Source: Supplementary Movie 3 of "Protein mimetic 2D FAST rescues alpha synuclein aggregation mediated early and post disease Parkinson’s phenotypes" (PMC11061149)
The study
The authors screen synthetic protein-mimetic small molecules (oligopyridylamides) against aggregation of the Parkinson's-linked protein α-synuclein, then test selected compounds in cells and in C. elegans disease models.

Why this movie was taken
It belongs to a set of movies of worm movement on day 3 and day 8, comparing wild-type N2 worms, NL5901 worms, and NL5901 worms given the compound NS163. This one shows NL5901 worms on day 3 without compound. NL5901 expresses human α-synuclein fused to YFP in the body wall muscle cells. The view appears to be plain transmitted light on a blue background, so worms look dark and no fluorescence is shown. Single panel, several worms in the field, no labels. In the paper's plate-reader motility assay, worms are kept in liquid medium at 20 °C; that this movie was filmed in the same conditions is likely but not stated. 145 frames; frame interval and scale are not given.

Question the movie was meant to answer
How do untreated NL5901 worms move on day 3, for comparison with the other worms in the set?

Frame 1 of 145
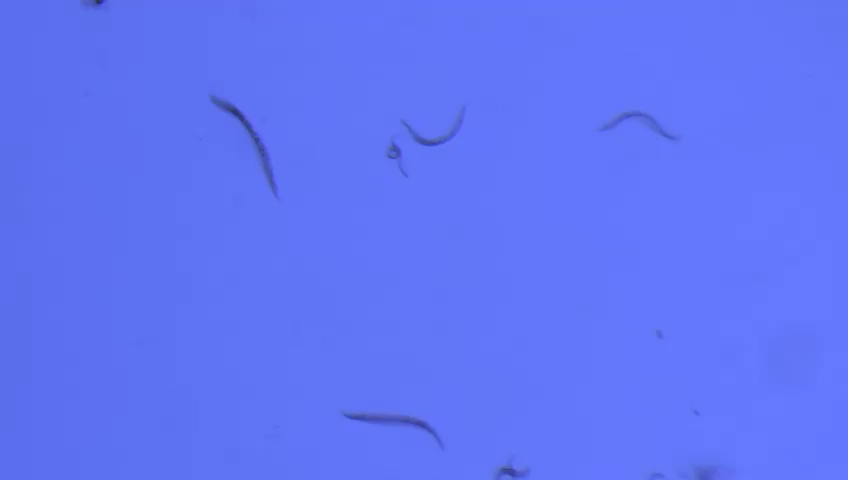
Each animal is a *C. elegans* worm driven by four strips of body wall muscle, two dorsal and two ventral, running along a pressurised, elastic body. Cholinergic motor neurons contract the muscle on one side while GABAergic neurons relax the opposite side, and the alternation bends the body in the dorsoventral plane. In liquid, worms typically thrash, swinging between C-shaped bends once or twice a second when healthy. In NL5901 these same muscle cells carry human α-synuclein–YFP, which from other work gathers into inclusions with age and slows movement. The movie therefore tests the output of the muscle and its motor circuit; aggregates cannot be seen in transmitted light, and day 3 probably precedes the worst decline.

The muscles are evidently able to shorten one side of the body, since one worm holds a deep, single C-bend, as in swimming, while another carries a shallower wave with its ends curving the other way. The largest worm is only gently arched and the lowest bends mainly near one end; these could be phases of a stroke or weaker bending, which one frame cannot separate. The large worm's dark, granular interior probably reflects gut granules and perhaps eggs. A much smaller, looped body beside the C-bent worm may be a coiled larva, so ages may be mixed.

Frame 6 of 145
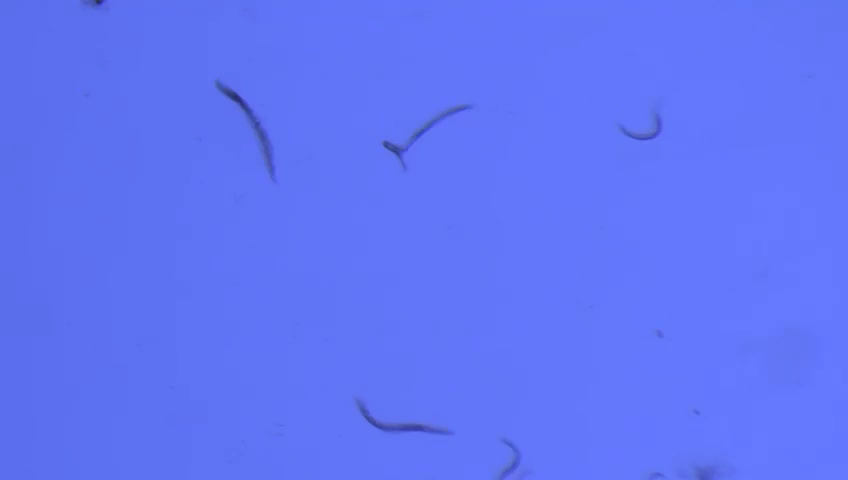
The motor circuit is alternating contraction between dorsal and ventral muscle, so these untreated worms are actively thrashing on day 3. The large worm, which looked weakly bent before, straightens, bows the opposite way and returns to its first curvature, about one full cycle in five frames; its gentle arch was partly stroke phase, although its bends remain shallow. The middle worm reverses its C-bend, with the new curve starting at the end near the small loop and spreading along the body. That end tapers and touches the other body, so it could be a head leading a normal wave or a tail leading a backward one. The right-hand worm reverses into a deep U, and the lowest one swings through a C and begins to unbend.

Muscle shortening and relaxation therefore still work. There is no frame interval to give a thrash rate, and the frames are unevenly spaced: the step before every fifth frame covers about twice the usual time, so bends can look sudden there. The small loop keeps its shape until the middle worm reaches it, then tips over, which leaves open whether it moves itself.

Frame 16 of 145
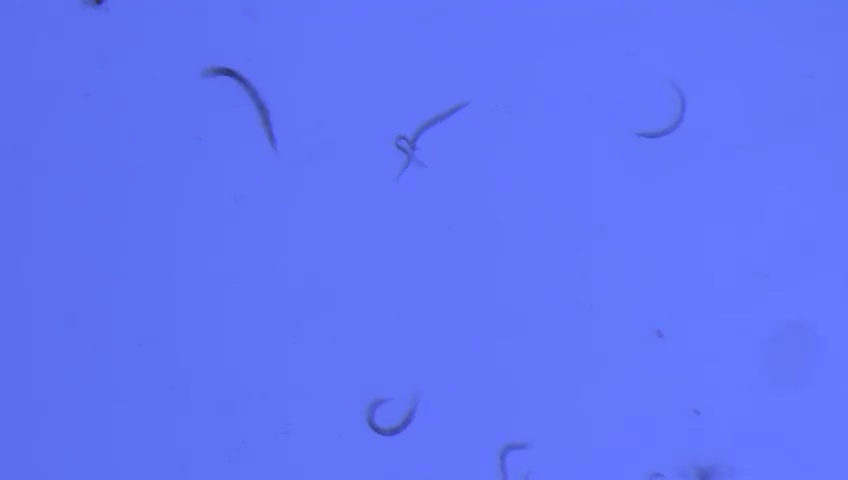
The lowest worm's motor circuit is sending bends from one end of its body to the other, so its swimming is a travelling wave rather than a simple flip. Its upward-opening bend gives way to a downward-opening C by frame 11 and a deep upward-opening C by frame 16. Each time, the new bend appears first at the left end while the old one persists at the right, marking the left as the probable head. The large worm keeps alternating between near-straight and arched on one side, bending most at its blunter end. The right-hand worm straightens, then forms a wide C; its temporary shortening may reflect bending or rolling out of the focal plane. Muscle drive is thus sustained but uneven between animals, though sparse sampling could hide strokes.

The looped body uncurls into an S: it is flexible and worm-like, perhaps a larva, moving itself or pulled by the middle worm.

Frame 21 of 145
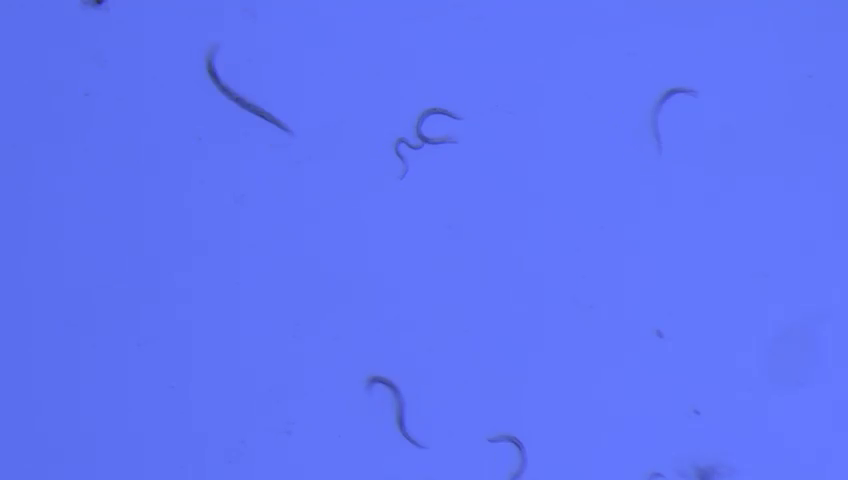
The motor circuit is still driving full dorsoventral reversals, but each worm runs on its own rhythm. The lowest worm tightens its C slowly, almost into a ring, over frames 16-19 and is an S by frame 20. The new opposite bend is at the left end while the old curve persists behind, supporting that end as the head and the bend as a travelling wave. Recording steps are doubled just before frame 20, so the opening is fast but not as abrupt as it looks. Muscle on one side probably stays contracted until inhibition and opposite-side excitation take over; wild-type worms filmed on day 3 for the same study also hold near-closed bends, so this one is not evidence of α-synuclein toxicity.

The right-hand worm straightens and reverses its C, and a worm at the lower edge also reverses. The large worm arches, straightens, arches again and then bends the opposite way, so it does use both sides; its changes between neighbouring frames suggest strokes may be undersampled. The middle worm curls more gradually, perhaps hindered by the small worm, which stays in contact and opens into a wavier shape, either actively or because it is pulled.

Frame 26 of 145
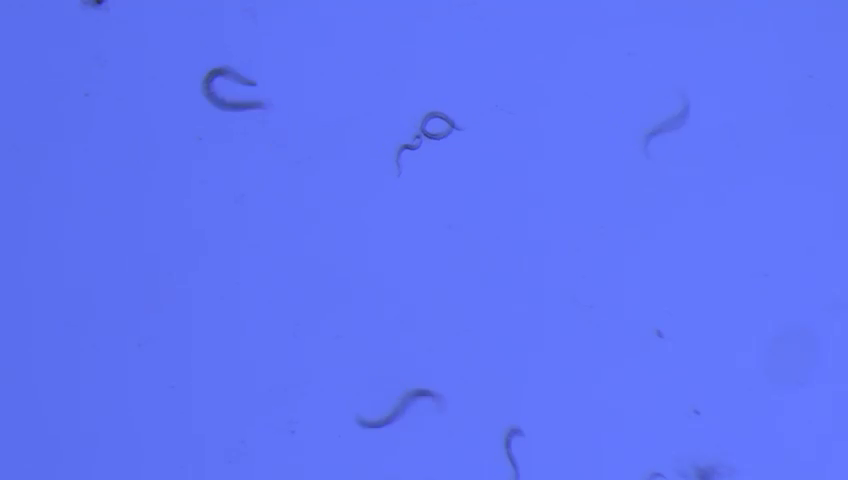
The large worm's motor circuit now drives one long, strong contraction, so my reading of its bends as consistently shallow was wrong. Its curvature starts at the blunter, probable head end and spreads along the body over five frames, folding it into a deep U. Day-3 muscle in this animal can therefore shorten substantially on one side despite carrying α-synuclein–YFP.

Other worms cycle faster. The right-hand worm passes through an S into the opposite C, then begins another reversal, each new bend arising at its lower end, probably its head. The lowest worm again closes nearly into a ring, pauses briefly, then opens into an S led by its left end; the repeat suggests this is part of its normal stroke.

The middle worm barely moves before its ends cross into a closed ring, possibly sustained contraction on one side. Meanwhile the small worm curls tightly where they touch, which favours active bending, although entanglement could still contribute.

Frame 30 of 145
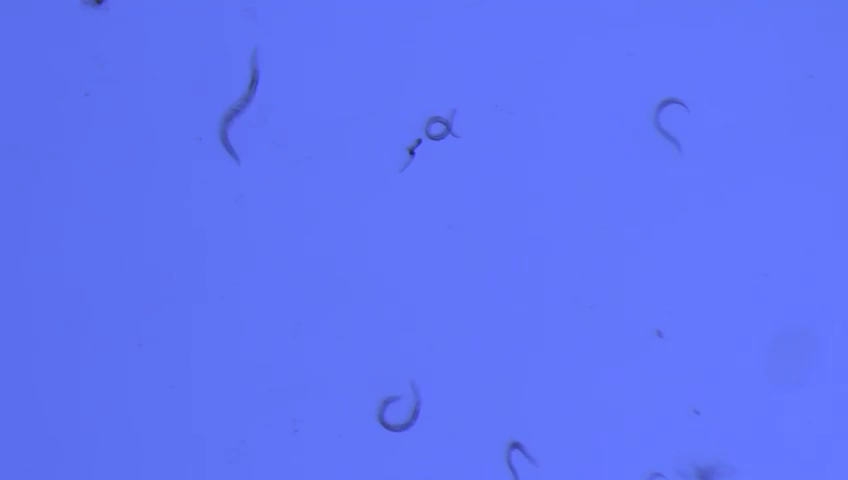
The large worm is handing contraction over from one side of its body to the other. The upper arm of its U straightens, then swings outward, while the middle and lower body keep the old curve, so by frame 30 it forms a shallow S. The new bend leads from that end, probably the head. The opening starts slowly and finishes quickly, as expected if inhibition releases the contracted muscle while opposite-side muscle pulls and stored elastic strain helps.

The lowest worm's bend spreads from its left end until the body again nearly closes, so deep curling recurs in its stroke. The right-hand worm forms a C, then its lower end uncurls first, supporting that end as its head.

The middle worm stays coiled and tightens until both ends protrude across the ring. Contact with the small worm now looks slight, favouring sustained one-sided contraction over entanglement. Such coiling alone cannot be attributed to α-synuclein. The small worm folds and darkens where it overlaps itself, probably twisting out of plane.

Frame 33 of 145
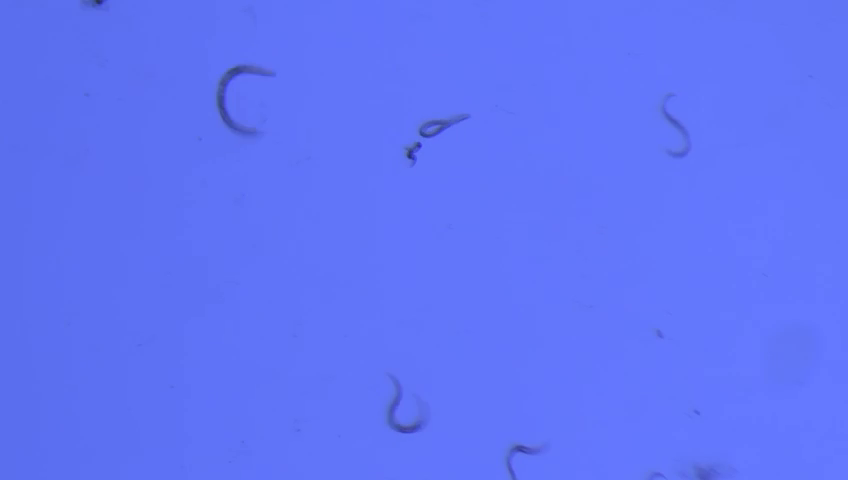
The large worm's motor circuit puts its bend back on the side it used for the previous U, so my handover reading was premature. The opposite bend at its upper end never spreads down the body in these frames. That end instead curls back by frame 31, and both ends then sweep inward, blurred by speed in frame 32, to form a wide C. The half-stroke may have been cut short, or a fast reversal may have fallen between frames.

The other worms pass bends along as before. The right-hand worm deepens a new curve at its lower end while the old hook persists above, and the lowest worm nearly closes, then turns its left end outward, supporting both as heads.

The middle worm's muscles ease their coil only partly: its crossed ends come together and lie side by side, leaving a teardrop loop. Strong bending therefore remains in the midbody, probably through continued one-sided contraction. The small worm folds slightly further while this loop holds still, which favours its own muscle activity over being pulled.

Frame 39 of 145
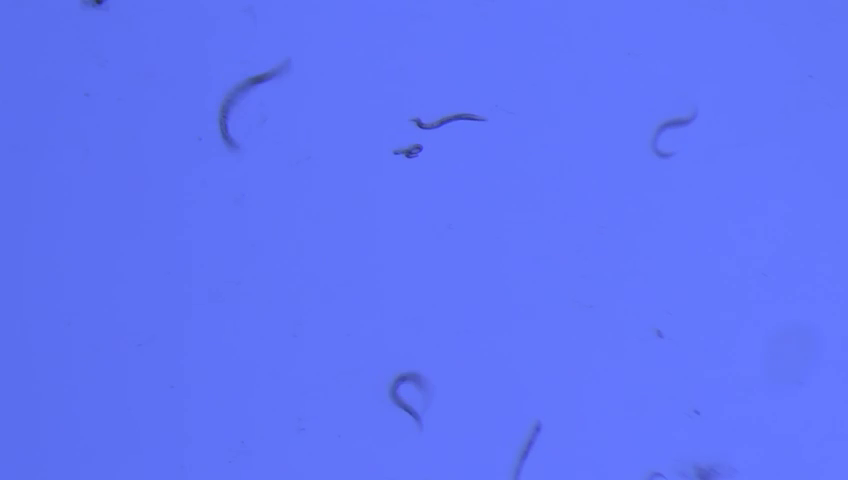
The middle worm's muscles release the prolonged coil. Its teardrop loop holds through frame 34 and is a hook by frame 35, a doubled recording step, so the release is quick but its true speed is uncertain. The remaining bend moves toward the left end as the body extends and shifts slightly to the right, probably through relaxation of contracted muscle and elastic recoil. Its coil was therefore reversible, not paralysis. This direction argues against the left end being the head, unless the worm is backing up.

The large worm is nearly straight by frame 35, then bends again on the same side, starting at the upper, probable head end and forming a C by frame 38. Its strokes look one-sided here, but blur within frames and the missing step mean brief opposite bends could be missed.

The lowest and right-hand worms both complete reversals led by their presumed heads. The lowest switches sides within two frames, then tightens more slowly to near closure; in crawling worms too, bending is slower than unbending (PMC8560089).

The small worm remains knotted but extends one end while clear of its neighbour, further supporting active movement, though fluid flow could contribute.

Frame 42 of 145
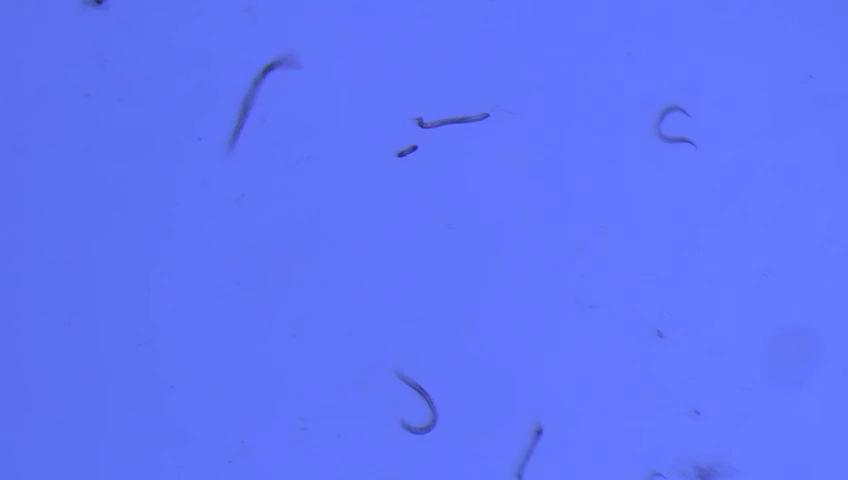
The large worm's motor circuit separates two strokes with a brief pause. Its C is almost straight by frame 40, after a doubled recording step, the body stays extended and sharp through frame 41, then the upper, probable head end sweeps back towards the side just used. This again looks one-sided, though blur at both ends in frames 39 and 42 shows that strokes are fast relative to sampling.

The lowest worm opens from a near-closed loop to an S by frame 40, and the bend at its lower end then deepens until only a C remains. Its body sweeps too far between frames 39 and 40 to tell whether that end leads a new bend or carries the last of the old one. The right-hand worm completes its C, then starts turning its lower end outward, keeping that end as the probable head.

The middle worm is nearly quiet after uncoiling: its body flattens slightly while a small hook persists at its thin left end. That taper adds support to a left tail. The small worm closes from a knot into a compact rod without contact, by tighter folding or by its coil turning edge-on.

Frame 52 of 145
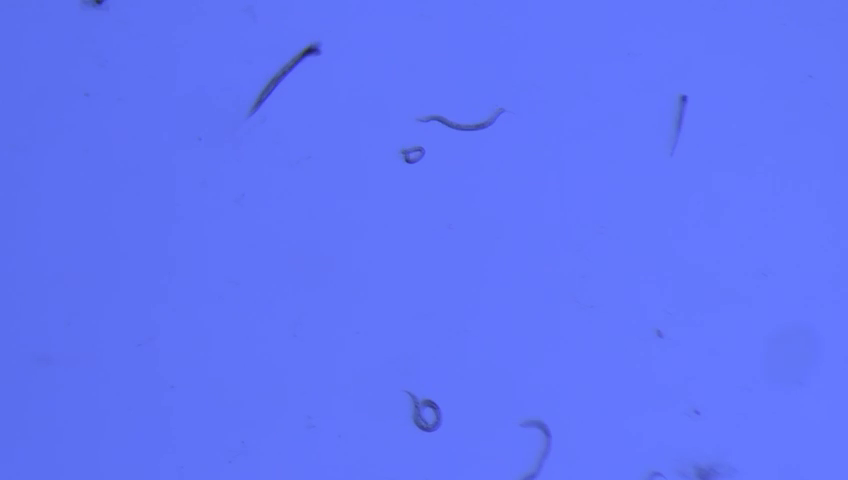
Two worms now hold deep coils while others keep cycling, so tight curling is not peculiar to the middle worm. The lowest worm's muscles close its C into a ring by frame 46, then hold an overlapping coil with one slender end, probably the tail, protruding; sustained one-sided contraction probably outlasts its usual stroke. The right-hand worm spirals in at its upper end over frames 43-49, then passes through an elongated, blurred ring at frame 50 to a rod with one dark end. It probably has not uncoiled but has rolled edge-on.

Rolling also revises two earlier readings. The small worm's rod opens into a ring by frame 49, so it was probably a coil seen edge-on. The middle worm goes from hooked rod to an S-wave by frame 50; its earlier flatness may have hidden bends along the viewing axis rather than shown quiescence.

The large worm bends to the opposite side in frame 45 before arching back, weakening my one-sided reading. Its net shift toward its upper end supports that end as the head. The worm at the lower edge hooks, straightens and hooks again to the same side.

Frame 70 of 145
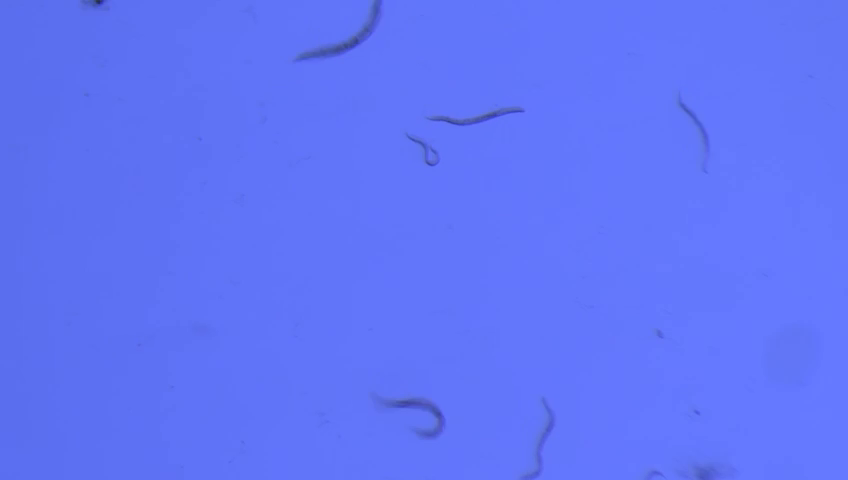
The worms' muscles release their coils and go back to alternating bends, so prolonged curling on day 3 again looks like a reversible motor state, not a fixed contracture. The right-hand worm's short rod shows up as an elongated ring by frame 58, confirming a coil seen edge-on; it extends by frame 64, curls into a C, then opens to a shallow arch. The small worm holds its ring longer, first freeing both ends, then unwinding into a hook without touching a neighbour, which fits slow relaxation.

The large worm makes deep bends on opposite sides in frames 61 and 64, then returns to the first by frame 70, so my one-sided reading was wrong. Its continued advance toward its upper end supports that end as the head. The middle worm also reverses its curvature and drifts right, favouring a right head. The lower-edge worm now hooks both ways.

The lowest worm opens, recloses and opens on the same side; probably its contraction only partly releases, although reversals between sampled frames could be missed.

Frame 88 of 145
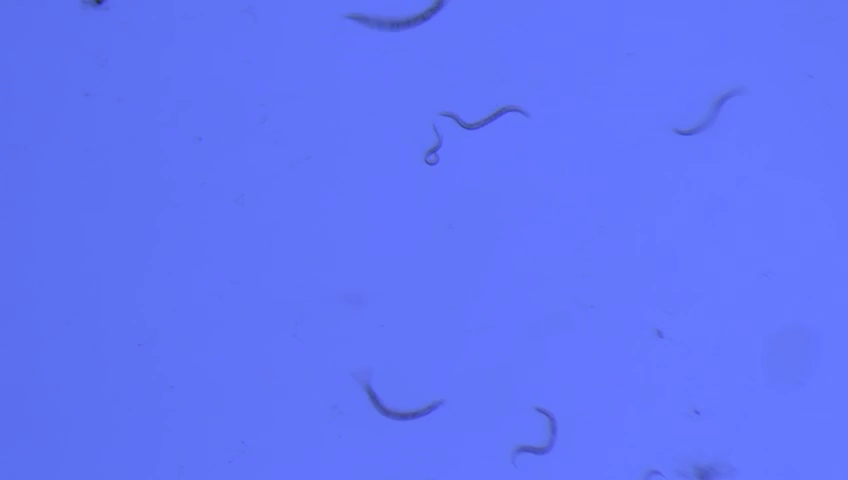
The worms' motor circuits now run in two modes: some animals thrash steadily, while others hold or slowly shift one-sided bends. The lowest worm has regained full alternation, swapping arch and opposite curve from frame 76 onward, so its incomplete release was temporary; its often-blurred left end sweeps fastest, fitting a head that leads each stroke. The large worm bends strongly both ways while advancing toward its upper end, now partly out of view.

The middle worm changes more slowly. Its right end curls up, deepening a U by frame 82, then turns the other way by frame 88 while the midbody keeps the old curve, supporting a right head and a travelling wave.

The right-hand worm's lower end curls into a loop, then opens into an S. The small worm tightens without contact, then partly uncoils, strengthening active bending. The lower-edge worm keeps a same-sided hook from frame 76, probably sustained contraction, though reversals could be missed. Such variation between animals cannot by itself be assigned to α-synuclein.

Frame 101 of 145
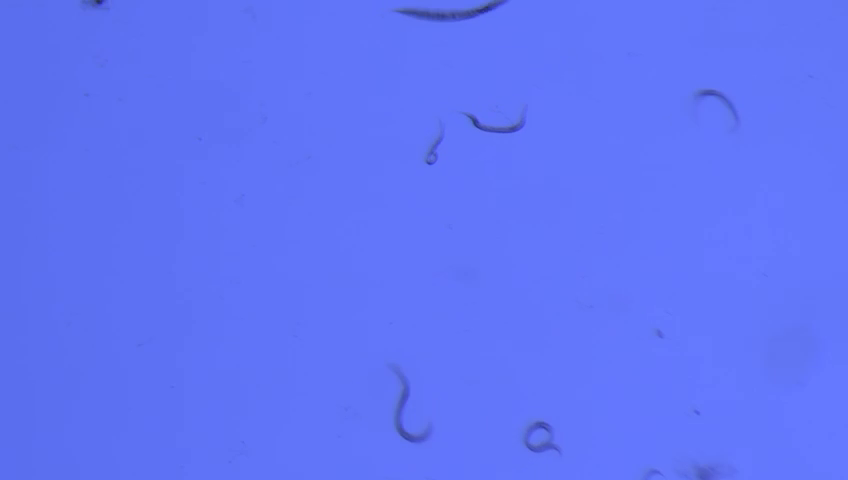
The motor circuits keep cycling between tight one-sided contraction and its release, at a different pace in each worm. The large worm is fastest and steadiest: its exposed body flips side at nearly every sampled moment through frame 97, compatible with the roughly five-frame cycle seen early on, so its muscle shows no obvious fatigue within the clip.

The larger lower worm passes through an S, then keeps the same arch from frame 95 to 99 as it tightens, before reversing by 101. Its smaller neighbour unbends, bends the other way and closes steadily into a ring with one end protruding, probably continued contraction on that side.

The right-hand worm uses its coil to turn. Its right end curls inward to a loop by frame 95, the tip crosses the body at 96-97, and the loop unwinds by 99 with that leading end pointing left, probably reversing its heading. In crawling worms such coils add a pulse of head bending to the body wave and serve reorientation (PMC5030097). The end leading the coil is thus the probable head. The middle worm carries several shallow bends, then sweeps its right end upward, again leading from the probable head. The small worm tightens, then eases, but never fully uncoils.

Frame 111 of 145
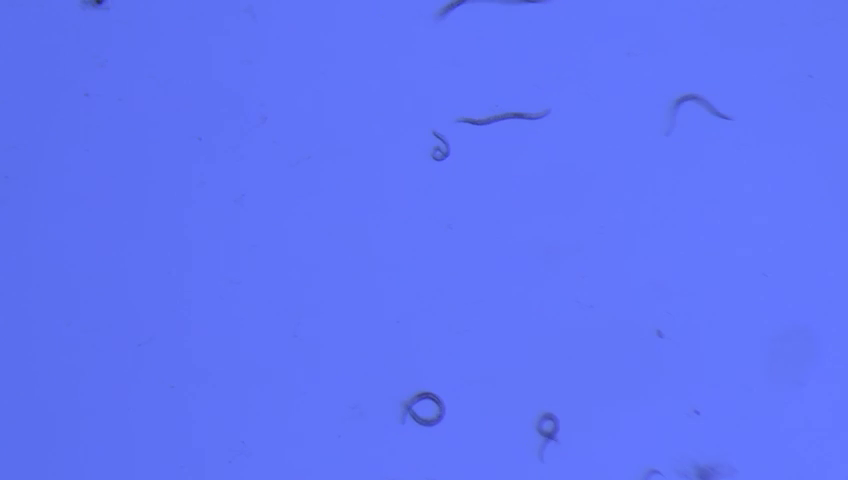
The motor circuits of the large and right-hand worms now run at a similar steady pace. The right-hand worm shows its arch at frames 101, 106 and 111 and the opposite bend at 104 and 109, about a five-frame cycle; the large worm's exposed body also swaps sides, compatible with its earlier rate. The right-hand worm's bends now start at its left end, its right end tapers like a tail, and the body moves left, which fits a head turned round by the recent coil. That coil was thus a manoeuvre within an intact rhythm, not lasting weakness.

The larger lower worm switches sides quickly, then contracts slowly. Its right end flips outward at 104, the opposite curve fills that half by 106, and the body closes into a crossed ring by 111. The bend leads from the right end, against my left-head reading, unless it turned or is backing up.

Its smaller neighbour stays coiled for about two such cycles, probably through sustained one-sided contraction, though the protruding tip swings round. The middle worm unbends and makes only shallow waves, mostly at its right end. The small worm keeps its lower coil while hooking its free end, so part of its body still bends.

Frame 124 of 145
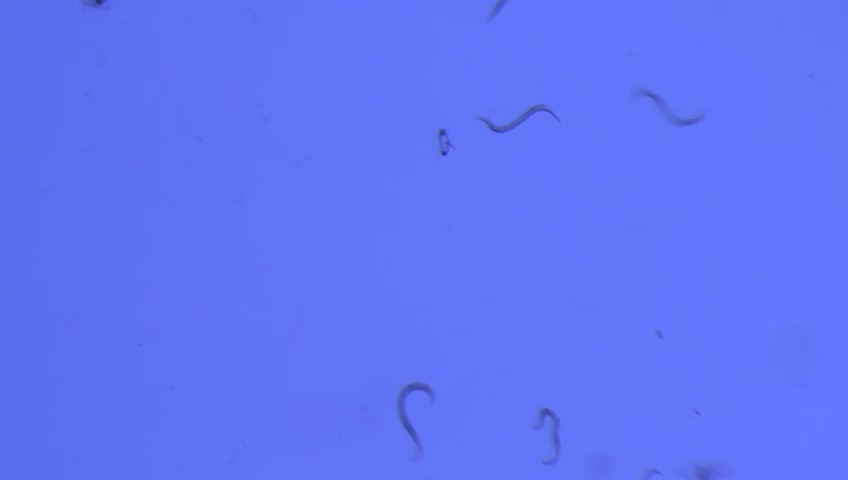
The motor circuits of several worms release one-sided contraction, so coiling again proves reversible. The smaller lower worm holds its ring to frame 113, loosens it by 115 and opens into a hook by 117. Its free upper end then flares outward while the midbody stays curved, so the release is only partial.

The larger lower worm opens its ring within a few frames, passes through an S at 114, and closes again into a loop by about 118. It reverses once more, with the new bend starting at the upper end by 122 and growing by 124. Because its ends cross in each loop, I cannot settle which is the head.

The middle worm deepens to a U, then turns its right end over and becomes an S, supporting a right head. The large and right-hand worms keep to about a five-frame rhythm, again without evident fatigue, though little of the large worm is still in view.

The small worm looks almost straight at 115, but it is foreshortened with a dark lower tip, and a hook shows there at 116. Its lower end was probably still folded and seen edge-on before it recoils without contact by 122.

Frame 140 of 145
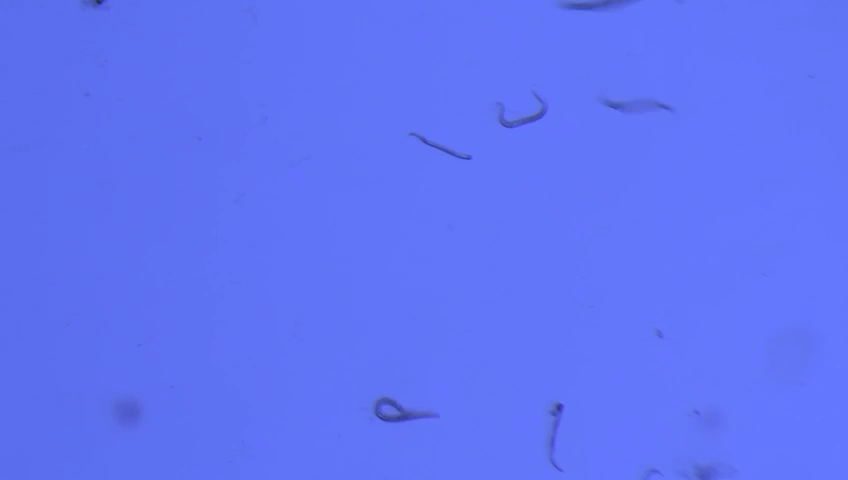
The motor circuits keep the fast and coiling modes side by side to the end of the clip. The right-hand worm shows the same upward-opening bend at frames 127, 132 and 137, with opposite curvature at 129 and 135, so its five-frame rhythm persists. The larger lower worm, by contrast, closes into a ring by 129 and holds it to 137, nearly two such cycles, before part of its body extends by 140. Its upper end led this coil by curling inward; a slender tip then protrudes below the ring and the other end emerges beside it, but the ends cross and I cannot say which is the tail. One-sided contraction probably outlasts the usual switch.

Its smaller neighbour closes again, then straightens its lower body by 135 while its upper end stays tightly folded, so relaxation is regional. The middle worm slowly turns its right end upward, again leading from its probable head.

The small worm uncoils without contact, through an S and shallow waves, to almost straight by 140. Extended, it reaches roughly two-thirds of the middle worm's length and about half of the large worm's, so coiling exaggerated its smallness, but body sizes, and perhaps ages, do differ.

